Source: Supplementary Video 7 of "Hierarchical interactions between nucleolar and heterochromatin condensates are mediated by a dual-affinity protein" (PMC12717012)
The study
The authors use live imaging, genetics and simulations in Drosophila melanogaster embryos and cultured cells to ask how pericentromeric heterochromatin and the nucleolus are arranged relative to each other in the nucleus.

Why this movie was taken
It is part of the test of what happens to heterochromatin when the ribosomal RNA genes (rDNA), where nucleoli normally assemble, are missing. It shows live nuclei of the amnioserosa, a tissue with larger cells, in embryos completely lacking rDNA because of a rearranged X chromosome. Magenta is RFP-HP1a, which marks pericentromeric heterochromatin. Green is not named in the caption; from the text it is almost certainly GFP-Fibrillarin (Fib), a nucleolar protein. Single panel, described as maximum intensity z projections. A printed clock runs from 0 to 62 min, with frames probably about 1 min apart; 0 min is the start of the chosen time window. Scale bar 5 µm.

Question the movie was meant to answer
Without rDNA, how are HP1a and the green protein arranged in these nuclei, and does the arrangement change over about an hour?

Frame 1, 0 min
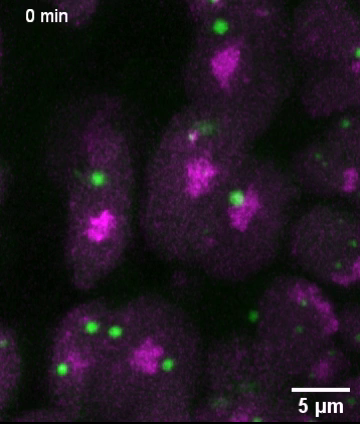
These are nuclei of the amnioserosa, a thin extraembryonic epithelium of large cells. HP1a binds methylated H3K9 and helps gather the pericentromeric repeats of different chromosomes into one heterochromatin domain. In normal flies the rDNA arrays lie within X and Y heterochromatin, so ribosomal RNA transcription builds the nucleolus right there and ties it to that domain. These embryos have no rDNA, presumably living on maternal ribosomes, so the movie asks where heterochromatin and a nucleolar protein (the second marker, almost certainly Fibrillarin) settle once that tether and the rRNA scaffold are gone.

Heterochromatin still clusters: most of the large nuclei hold one compact, irregular HP1a domain about 3 µm across, above a dim nucleoplasmic pool. Fibrillarin also still condenses, into smooth spheres of roughly 1 µm, as expected of liquid-like droplets, though shape alone does not prove it. The two are often uncoupled: in the elongated nucleus the sphere sits about 4 µm from the HP1a domain. Elsewhere spheres lie at its edge or overlap it, but in a z projection overlap may only mean different depths. One nucleus pairs a small HP1a focus with a faint Fibrillarin patch, away from its main domain. Whether these contacts last is still unknown.

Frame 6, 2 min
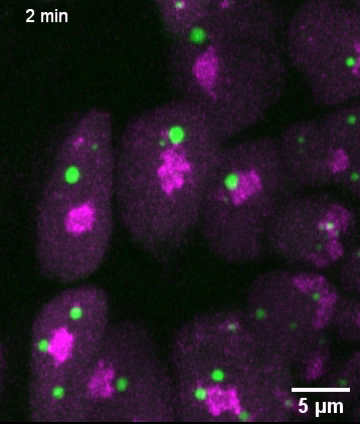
The amnioserosa nuclei shift and change depth within the tissue, while the relationship between heterochromatin and nucleolar protein inside them mostly holds. Neighbouring nuclei move by a micrometre or two and previously overlapping outlines separate, perhaps because the living epithelium is contracting or stretching.

In the central nucleus, the faint Fibrillarin patch I noted becomes a bright, round droplet about 1.5 µm across. I now think it was probably a droplet only partly within the imaged depth, since an HP1a domain in a nearby nucleus brightens sharply too; rapid condensation is less likely. A smaller Fibrillarin droplet beside it has not visibly fused with it.

The elongated nucleus still keeps its droplet about 4 µm from HP1a, whereas its neighbour's droplet stays at the heterochromatin edge. Separate and touching arrangements can therefore both last a couple of minutes. Another nucleus now shows one droplet beside HP1a and two apart, so position varies even within one nucleus.

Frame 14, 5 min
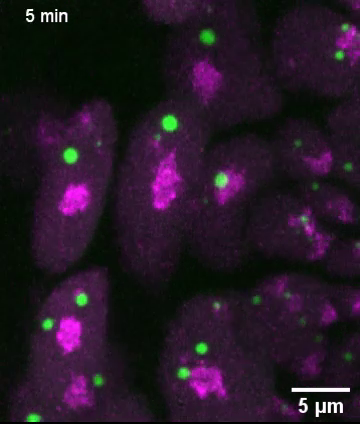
Heterochromatin and Fibrillarin droplets come apart within a single nucleus over these three minutes. In the central nucleus, the large droplet almost touched the HP1a domain, but their centres move from about 3 to 5 µm apart, opening a clear gap. The nucleus narrows and lengthens along the same axis and its HP1a domain stretches too, so tissue forces are probably deforming the nucleus and carrying its contents apart; tilting could also contribute in a projection. The droplet stays round, consistent with surface tension, whereas HP1a follows the shape of its chromatin. The small droplet stays separate and beside a minor HP1a focus, so it may be held by that chromatin.

Contact looks optional rather than fixed. In the lower nucleus nearest the elongated one, an edge-touching droplet also pulls away slightly, while another nucleus keeps its droplet overlapping HP1a. The elongated nucleus holds its nearly 4 µm separation, so no steady attraction is evident there yet.

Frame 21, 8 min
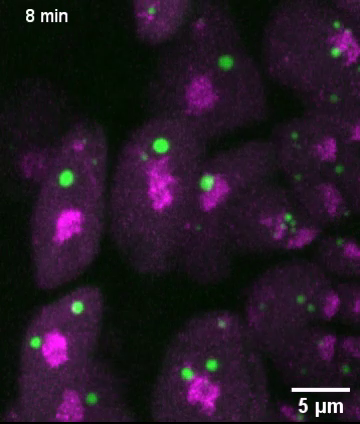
Separation of heterochromatin and Fibrillarin proves reversible. In the central nucleus, the large droplet's distance from the HP1a domain falls from about 5 to just over 3 µm, nearly restoring contact. Most of the return occurs within the first minute or so, and the droplet then stays close. By 8 min the nucleus is also shorter and broader, so relaxing tissue strain or tilt explains this better than slow attraction, and the gap I described at 5 min was no lasting detachment. The small droplet appears against the large one at 6 and 7 min, yet is separate again at 8 min. Either they lay at different depths or something, perhaps bound chromatin, prevents fusion.

In the lower nucleus nearest the elongated one, one droplet regains the HP1a edge while its sibling moves from about 3 to 4 µm away, overlapping a minor HP1a focus. Minor heterochromatin may thus hold a droplet away from the main domain. The elongated nucleus still keeps its roughly 4 µm separation.

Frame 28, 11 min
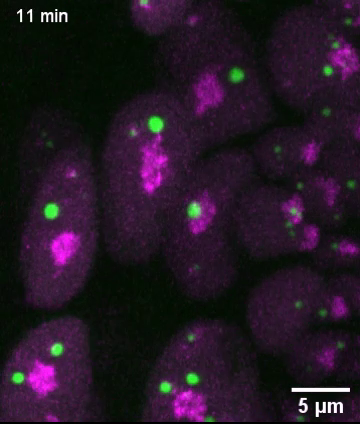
Fibrillarin droplets move closer to heterochromatin in two nuclei, but without lasting capture. In the elongated nucleus, the roughly 4 µm separation, steady until now, shrinks to about 3.4 µm within the first minute and then holds. A single step followed by a plateau fits a change in nuclear shape or tilt better than steady attraction. In the nucleus below it, the distant droplet returns from about 4 to 2.8 µm as the nucleus becomes broader and rounder, while its sibling loosens slightly from the HP1a edge. This weakens my suggestion that minor heterochromatin held that droplet in place; such a focus could simply travel with it.

The central nucleus lengthens and narrows again, yet its large droplet stays about 3.5 µm from the HP1a centre and meets the domain's stretched tip. Elongation therefore need not force separation. Its small droplet remains unfused and again overlaps a minor HP1a focus. The next nucleus keeps its droplet overlapping the main HP1a domain, so some associations persist.

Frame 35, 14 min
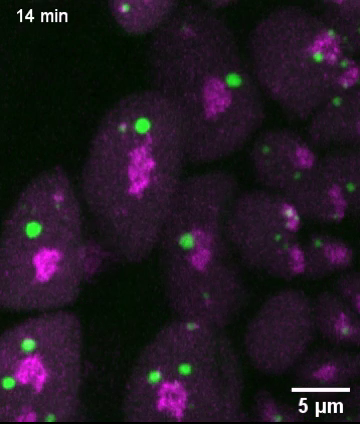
Heterochromatin and Fibrillarin meet mainly at their surfaces here, rather than mixing. In the nucleus beside the central one, the droplet that had overlapped the HP1a domain shifts to its edge within a minute and stays mostly there, with centres moving from about 0.8 to 1.5 µm or more apart. I counted that overlap as a persisting association, but it was probably at least partly a droplet lying above or below heterochromatin and seen in projection.

In the nucleus above the central one, the droplet approaches from about 2.8 to 2.1 µm, mostly in the first two minutes, and remains at the HP1a edge. Tilt or weak adhesion could explain this.

The elongated nucleus shows that spacing is elastic rather than fixed: its droplet moves out from 3.3 to about 4.2 µm by 13 min and is back near 3.1 µm at 14 min, a swing that suits a deforming nucleus better than a steady force. In the nucleus below it, both droplets swing the same way around HP1a by about 30°, so the nuclear contents are probably turning together. In the central nucleus, the small droplet briefly sits beside its minor HP1a focus, then overlaps it again, still unfused with the large droplet.

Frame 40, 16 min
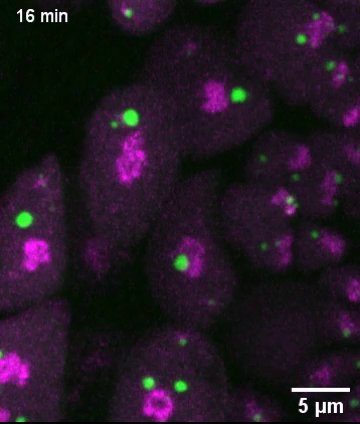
Fibrillarin droplets keep changing sides around heterochromatin without staying put, as expected of weakly linked bodies in nuclei that tilt and deform. In the nucleus above the central one, the droplet overlaps the HP1a domain at 15 min, centres about 1 µm apart, then by 16 min sits outside another part of its edge, about 2 µm away, while the nucleus broadens. A step out and back this quick suggests the droplet passing above or below HP1a as the nucleus rolls, not mixing. Beside the central nucleus, the droplet overlaps HP1a again, so the edge position I noted there was not stable.

In the central nucleus, the small droplet parts from its minor HP1a focus, which by 16 min lies between it and the large droplet. That further weakens the idea of a fixed tether; the focus might block fusion, though this is a guess.

The lowest nucleus keeps two unfused droplets outside a ring-like HP1a domain whose centre holds no visible Fibrillarin. The elongated nucleus holds its spacing near 3.2 µm.

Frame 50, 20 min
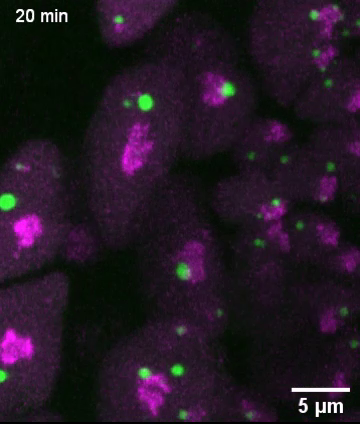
The same tissue strain affects different nuclei differently, which fits loose coupling between heterochromatin and the Fibrillarin droplets. In the central nucleus, the large droplet moves from about 3.6 to 4.6 µm from the HP1a centre by 17 min while the nucleus looks drawn out, then settles near 4 µm. This repeats the reversible separation seen earlier. The small droplet remains unfused about 1.5 µm away.

The nucleus above shows the opposite: its droplet returns to the HP1a edge by 17 min and stays partly overlapping until 20 min, centres about 1 µm apart. This contact outlasts the brief pass at 15 min, so weak adhesion is possible, although a stable depth offset would look alike.

In the lowest nucleus, the HP1a ring becomes less regular after 18 min but its centre stays much dimmer than its rim, so the hollow persists. Its two droplets stay about 3 µm apart, one touching HP1a. The elongated nucleus keeps its spacing near 3 µm, but by 20 min its droplet starts to swing around the HP1a domain, a direction of movement that distance alone does not show.

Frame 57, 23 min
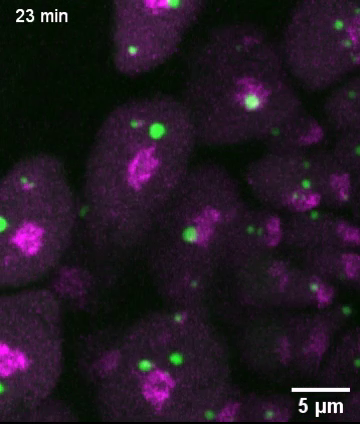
Fibrillarin and heterochromatin stay close without taking a fixed arrangement. In the nucleus above the central one, the droplet moves from the HP1a edge to overlap it by 21 min, then shifts across to its other side by 23 min, centres now under 1 µm apart and HP1a showing around it. Weak adhesion could keep the two together, with the droplet resting on the domain, but a nucleus rolling so that the droplet passes over HP1a would look the same; mixing or engulfment also would in projection.

In the elongated nucleus the droplet, until 20 min beyond one end of the HP1a domain, continues around to its flank at about 2.5 to 3 µm. It changes direction more than distance, as if the nuclear contents were turning.

As the central nucleus shortens and broadens, its large droplet returns from more than 4 to 3.4 µm from the HP1a centre, again fitting reversible strain or tilt. The small droplet remains unfused about 2 µm away, with its minor HP1a focus between them.

The lowest nucleus keeps its hollow HP1a domain, again a clear ring by 23 min, with its two droplets outside it and nearly 3 µm apart.

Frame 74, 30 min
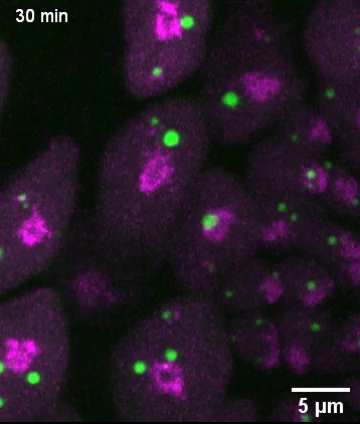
Prolonged contact between Fibrillarin and heterochromatin proves escapable. In the nucleus above the central one, the droplet I described as overlapping the HP1a domain moves to its edge by 24 min, shows a gap at 26 min, touches again at 27 min, then lies clear at 29 and 30 min, centres almost 3 µm apart. It leaves round and intact on the side opposite to where it arrived, while a minor HP1a focus keeps its place. The droplet therefore most likely travelled over or under the domain, carried by a roll of the nucleus or moving along the HP1a surface; stable engulfment or mixing now looks unlikely.

In the lowest nucleus the centre of the HP1a ring falls to about nucleoplasmic level from 26 min and stays there. HP1a chromatin has opened around a core that the visible Fibrillarin does not occupy. The two droplets swap contact in the last minute, one pulling off the ring as its sibling meets it, yet they stay unfused about 3 µm apart.

In the elongated nucleus, the large droplet leaves view beyond the domain's flank, while a small droplet pair with a minor HP1a focus nears the main domain, from about 5 to 3 µm, as that nucleus tapers. Turning or deformation explains this better than attraction. The central nucleus's large droplet stays near its HP1a tip.

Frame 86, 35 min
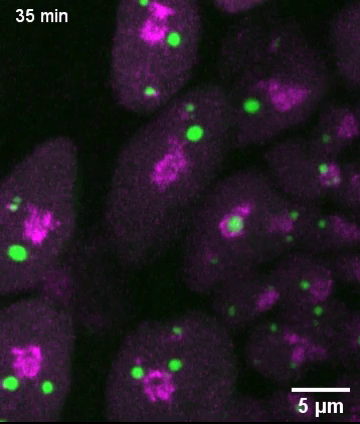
Heterochromatin now appears to surround a Fibrillarin droplet in the nucleus beside the central one. The droplet lies at the HP1a edge through about 33 min, then HP1a shows on both sides of it, and by 35 min it sits inside a ring with one HP1a arm extending away. Weak adhesion could let deformable chromatin wrap the droplet, much as heterochromatin borders nucleoli in normal cells. However, the droplet could equally lie above or below HP1a and be seen face-on as the nucleus turns. The nucleus above the central one looked similar at 23 min, yet its droplet escaped, and it stays mostly clear now, at about 3 to 3.5 µm after nearing 2.2 µm at 31 min.

In the elongated nucleus, the large droplet comes back into view at 31 min on the opposite side of HP1a, still about 3 µm from its centre, and keeps advancing. Its small droplet pair turns the same way, so much of the nuclear interior is probably rotating or rolling.

Rings without visible Fibrillarin inside persist in the lowest nucleus and show in the large nucleus that has come into view beyond the central one. Hollow heterochromatin is thus not limited to the nucleus that seems to wrap a droplet. The central nucleus's large droplet stays 3 to 3.6 µm from the HP1a centre.

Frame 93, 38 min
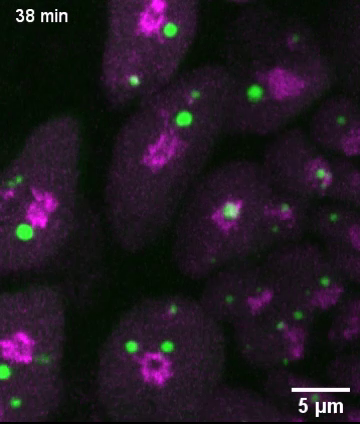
Heterochromatin keeps contact with the droplet in the nucleus beside the central one, but the ring I described at 35 min does not stay complete. By 38 min HP1a still overlaps and flanks the droplet, with irregular arms on several sides, so several minutes of contact favour weak adhesion. A droplet above or below the domain remains an alternative.

In the elongated nucleus, the large droplet first drifts from about 2.9 to 3.5 µm from the HP1a centre, then reaches its edge at about 2.3 µm within the last minute. The nucleus changes outline and its HP1a domain is reshaped too, so deformation or rolling explains this jump better than steady attraction. The droplet now lies on the side of HP1a opposite to where it sat in the first 20 min, so a roughly constant spacing hid a large change of position.

In the nucleus below that one, a Fibrillarin droplet fades after 37 min while its sibling stays bright. It has probably left the imaged depth; dissolution is less likely. In the lowest nucleus, contact swaps again: one droplet leaves the ring while its unfused sibling now borders it.

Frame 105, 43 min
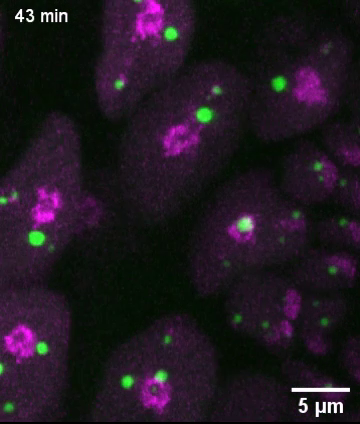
Heterochromatin hollows out in two more nuclei. In the central and elongated nuclei the middle of the HP1a domain, half or more as bright as its rim at 38 min, dims to roughly a quarter to a half of it by 43 min, while the domain keeps about the same outline. Fibrillarin does not fill the gap, so HP1a chromatin is probably giving way to something unlabelled, or folding into a shell; tilt alone is unlikely in separate nuclei that move independently.

Fibrillarin droplets that leave view can come back intact. In the nucleus below the elongated one, the faded droplet stays a dim smear until 42 min, then within a minute becomes a bright sphere at the HP1a edge, about 40° farther around the domain. That supports my reading that it had left the imaged depth, perhaps as the nucleus rolled.

In the elongated nucleus, the HP1a contact at 38 min is lost by 39 min: centres separate from about 2.3 to 3.2 µm, then ease back to 2.8 µm. Beside the central nucleus, the droplet slides to the HP1a edge by 42 min and overlaps it again at 43 min, consistent with weak, mobile adhesion or a depth offset. In the lowest nucleus, one droplet overlaps the ring's rim, still unfused with its sibling about 3 µm away.

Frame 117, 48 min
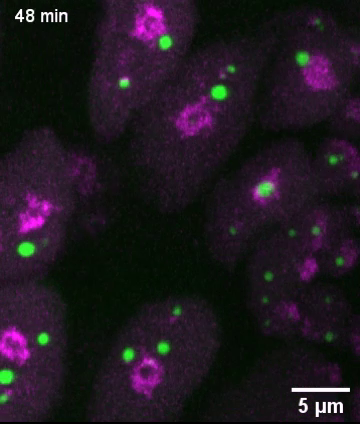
Hollow heterochromatin persists while its contacts with Fibrillarin are remade in some nuclei and lost in others. In the central nucleus the HP1a ring stays open through 48 min, its centre at or below about a quarter of the rim's brightness. The lowest nucleus keeps its ring, and the nucleus below the elongated one shows a dim HP1a centre too. Visible Fibrillarin stays outside all three, so the opening does not depend on a droplet sitting within it.

In the nucleus above the central one, whose HP1a remains solid, the droplet approaches from about 2.6 to 1.9 µm and now meets the HP1a edge. Weak adhesion could follow, but earlier contacts there did not last.

In the lowest nucleus, the droplet overlapping the HP1a rim is already off it by 44 min. Both droplets then stay outside the ring, unfused about 3 µm apart, so that overlap was probably at different depths. In the nucleus whose droplet returned at 43 min, contact persists to about 45 min, then a clear gap opens by 48 min, centres about 2.5 µm apart.

Beside the central nucleus, the droplet keeps overlapping HP1a while the nucleus shifts over 3 µm and the domain changes from cup-like to drawn out. This remains the best case for adhesion, though a stable depth offset still fits.

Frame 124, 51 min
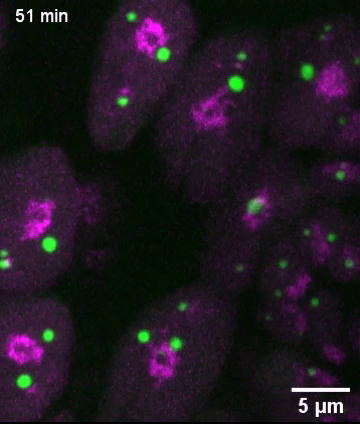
Fibrillarin keeps making and losing contact with heterochromatin, so the arrangement stays variable rather than settling. In the nucleus above the central one, the droplet that met the HP1a edge at 48 min holds there to 49 min, then a gap opens by 50 min, centres about 2.3 µm apart at 51 min. Weak adhesion, if any, failed again within minutes.

In the elongated nucleus the large droplet sweeps about 40° farther around HP1a, and in the nucleus below it both droplets turn the same way by roughly 15°. Shared turning inside a nucleus points to the nucleus rolling or rotating rather than to each droplet being pulled by heterochromatin.

In the lowest nucleus, one droplet overlaps the HP1a rim in the last minute, centres falling from about 2.4 to 1.9 µm, while its unfused sibling moves off slightly, so the ring has probably shifted relative to both.

The central nucleus moves over 1 µm, yet its droplet stays about 3.2 µm from the HP1a centre, at the tip of a thin HP1a strand. This might be local adhesion drawing out chromatin, or chance alignment. Beside it, droplet and HP1a stay associated but dim together with their nucleus, probably leaving the imaged depth.

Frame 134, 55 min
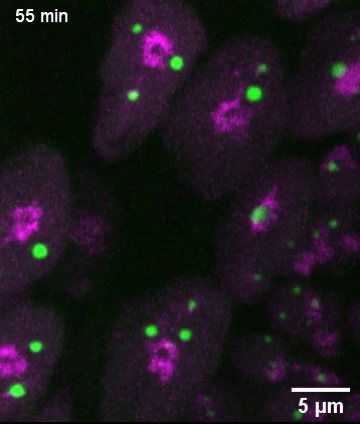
Heterochromatin and Fibrillarin droplets still make and break contact at different times in different nuclei. In the nucleus above the central one, the droplet closes the 51 min gap within about a minute and then stays against HP1a, partly overlapping it, to 55 min. A quick step followed by a hold could mean weak adhesion after a chance encounter or a new tilt; earlier contacts there did not last.

In the lowest nucleus, the droplet at the HP1a rim loosens, returns to the edge by 53 min, then lies clear by 55 min, centres about 2.7 µm apart. It remains unfused with its sibling.

The nucleus beside the central one brightens again with its droplet still at heterochromatin, supporting a depth shift as the cause of its dimming.

As the central nucleus broadens, its droplet shifts with the HP1a domain and eases from about 3.3 to 2.8 µm from its centre. The HP1a strand reaches alongside the droplet through 54 min, then shortens or tilts, so local attachment is possible but unproven.

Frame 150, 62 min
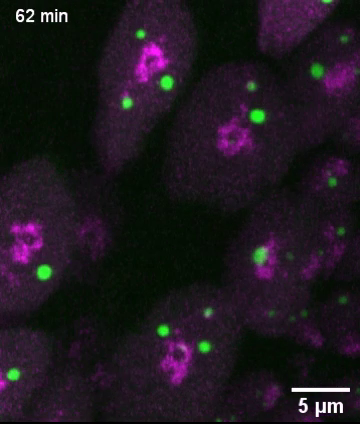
Heterochromatin ends the hour reorganised, while its contacts with Fibrillarin droplets have not converged on one arrangement. The central, lowest and elongated nuclei finish with open HP1a rings, their centres down to about nucleoplasmic level, as does the large nucleus beyond the central one. The nucleus above the central one keeps a solid HP1a domain, so hollowing is common here but not universal. Bright Fibrillarin droplets lie outside these rings; only a faint Fibrillarin signal shows within the lowest nucleus's ring around 57 min.

In the nucleus above the central one, the contact at 55 min loosens within a few minutes, leaving the droplet at or just off the HP1a edge, centres about 2 µm apart. In the lowest nucleus, one droplet touches the HP1a rim from 56 to 58 min, then lies clear. The siblings drift from about 3 to 3.8 µm apart, so nothing visibly drives them together.

The central nucleus keeps its droplet about 2.8 µm from the HP1a centre, its smaller droplet still unfused. Beside it, the droplet stays against heterochromatin, the most lasting association, though a depth offset remains possible.

Without rDNA, both bodies therefore persist but are loosely and variably coupled, and heterochromatin opens around something the visible Fibrillarin does not fill. This fits loss of the rDNA tether, although this movie has no normal nuclei for comparison.

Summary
Pericentromeric heterochromatin, marked by HP1a, and the nucleolar marker, almost certainly Fibrillarin, both assemble without rDNA but as loosely coupled bodies. Normally, rDNA within heterochromatin seeds the nucleolus there. At 0 min, most large amnioserosa nuclei hold one compact HP1a domain and round Fibrillarin droplets, either apart from it or at its edge. Distances fluctuate over minutes: in the central nucleus the centres separated at 5 min and came back closer by 8 min, probably through nuclear strain or tilt.

Two slower changes run through the hour. First, droplets change sides. In the elongated nucleus the large droplet, about 3 to 4 µm from HP1a, sits beyond one end of the domain until 20 min, reappears on the opposite side at 31 min and has swept roughly 200° around it by 62 min. Both droplets of the nucleus below turn the same way; above the central nucleus, a droplet crosses HP1a at 22 to 23 min and leaves on the other side. Neighbours turn in opposite senses, so nuclei probably roll or rotate individually. In other work, amnioserosa cells rotate their long axes by 90° into the tissue plane as they elongate (PMC11234378), but the stage here is not given. Second, HP1a domains hollow out without growing: the lowest nucleus is hollow to nucleoplasmic level from 26 min, and the central and elongated nuclei open mainly between 38 and 43 min. Above the central nucleus HP1a stays solid.

Beside the central nucleus, a droplet stayed with HP1a almost throughout, looking enclosed around 35 and 43 min but at one side by 62 min; weak adhesion or a depth offset could explain this.

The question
Largely answered. Without rDNA, Fibrillarin mostly forms round droplets outside or at the edge of HP1a, with clear gaps in several nuclei (0, 11, 43 and 62 min). The gaps show real separation, whereas overlap in a projection (23 and 43 min) cannot prove contact or enclosure. Droplet spacing shows no common trend toward joining or parting over the hour. HP1a itself does change: in the central nucleus its centre goes from about 70% of the rim's brightness in the first 30 min to about 15% from 43 min on. The movie contains no rDNA-bearing nuclei. In the paper's cycle 17 movie, nearly all bright Fibrillarin lies within or against HP1a, but those nuclei are smaller and not described as amnioserosa, so the comparison is only suggestive.

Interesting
1. HP1a rings form with little or no Fibrillarin inside (26, 43 and 62 min). In the paper's movie of amnioserosa without rDNA labelled with Pit, Pit signal builds up within compact HP1a, which then becomes a shell around it over about an hour. Pit, or what it binds, may therefore fill these rings. The rings and their progression are clear; their contents here are inferred from other embryos. Imaging Pit, Fibrillarin and HP1a together in three dimensions, with Pit depleted, would test this.

2. Small Fibrillarin droplets recur beside minor HP1a foci in several nuclei (23 and 62 min). They may mark a particular chromosome region, or be Cajal bodies: in fly embryos some small Fibrillarin foci outside the nucleolus contain coilin (PMC3160328). The pairing is fairly convincing; its identity is a guess. DNA FISH and coilin labelling would help.

3. Two droplets in the lowest nucleus remain unfused to 62 min, 2.2 to 3.8 µm apart throughout. Chromatin may keep them apart, they may rarely meet, or their surfaces may resist merging. I am confident that they stay separate, not why. Three-dimensional tracking, photobleaching and local chromatin disruption could distinguish these.

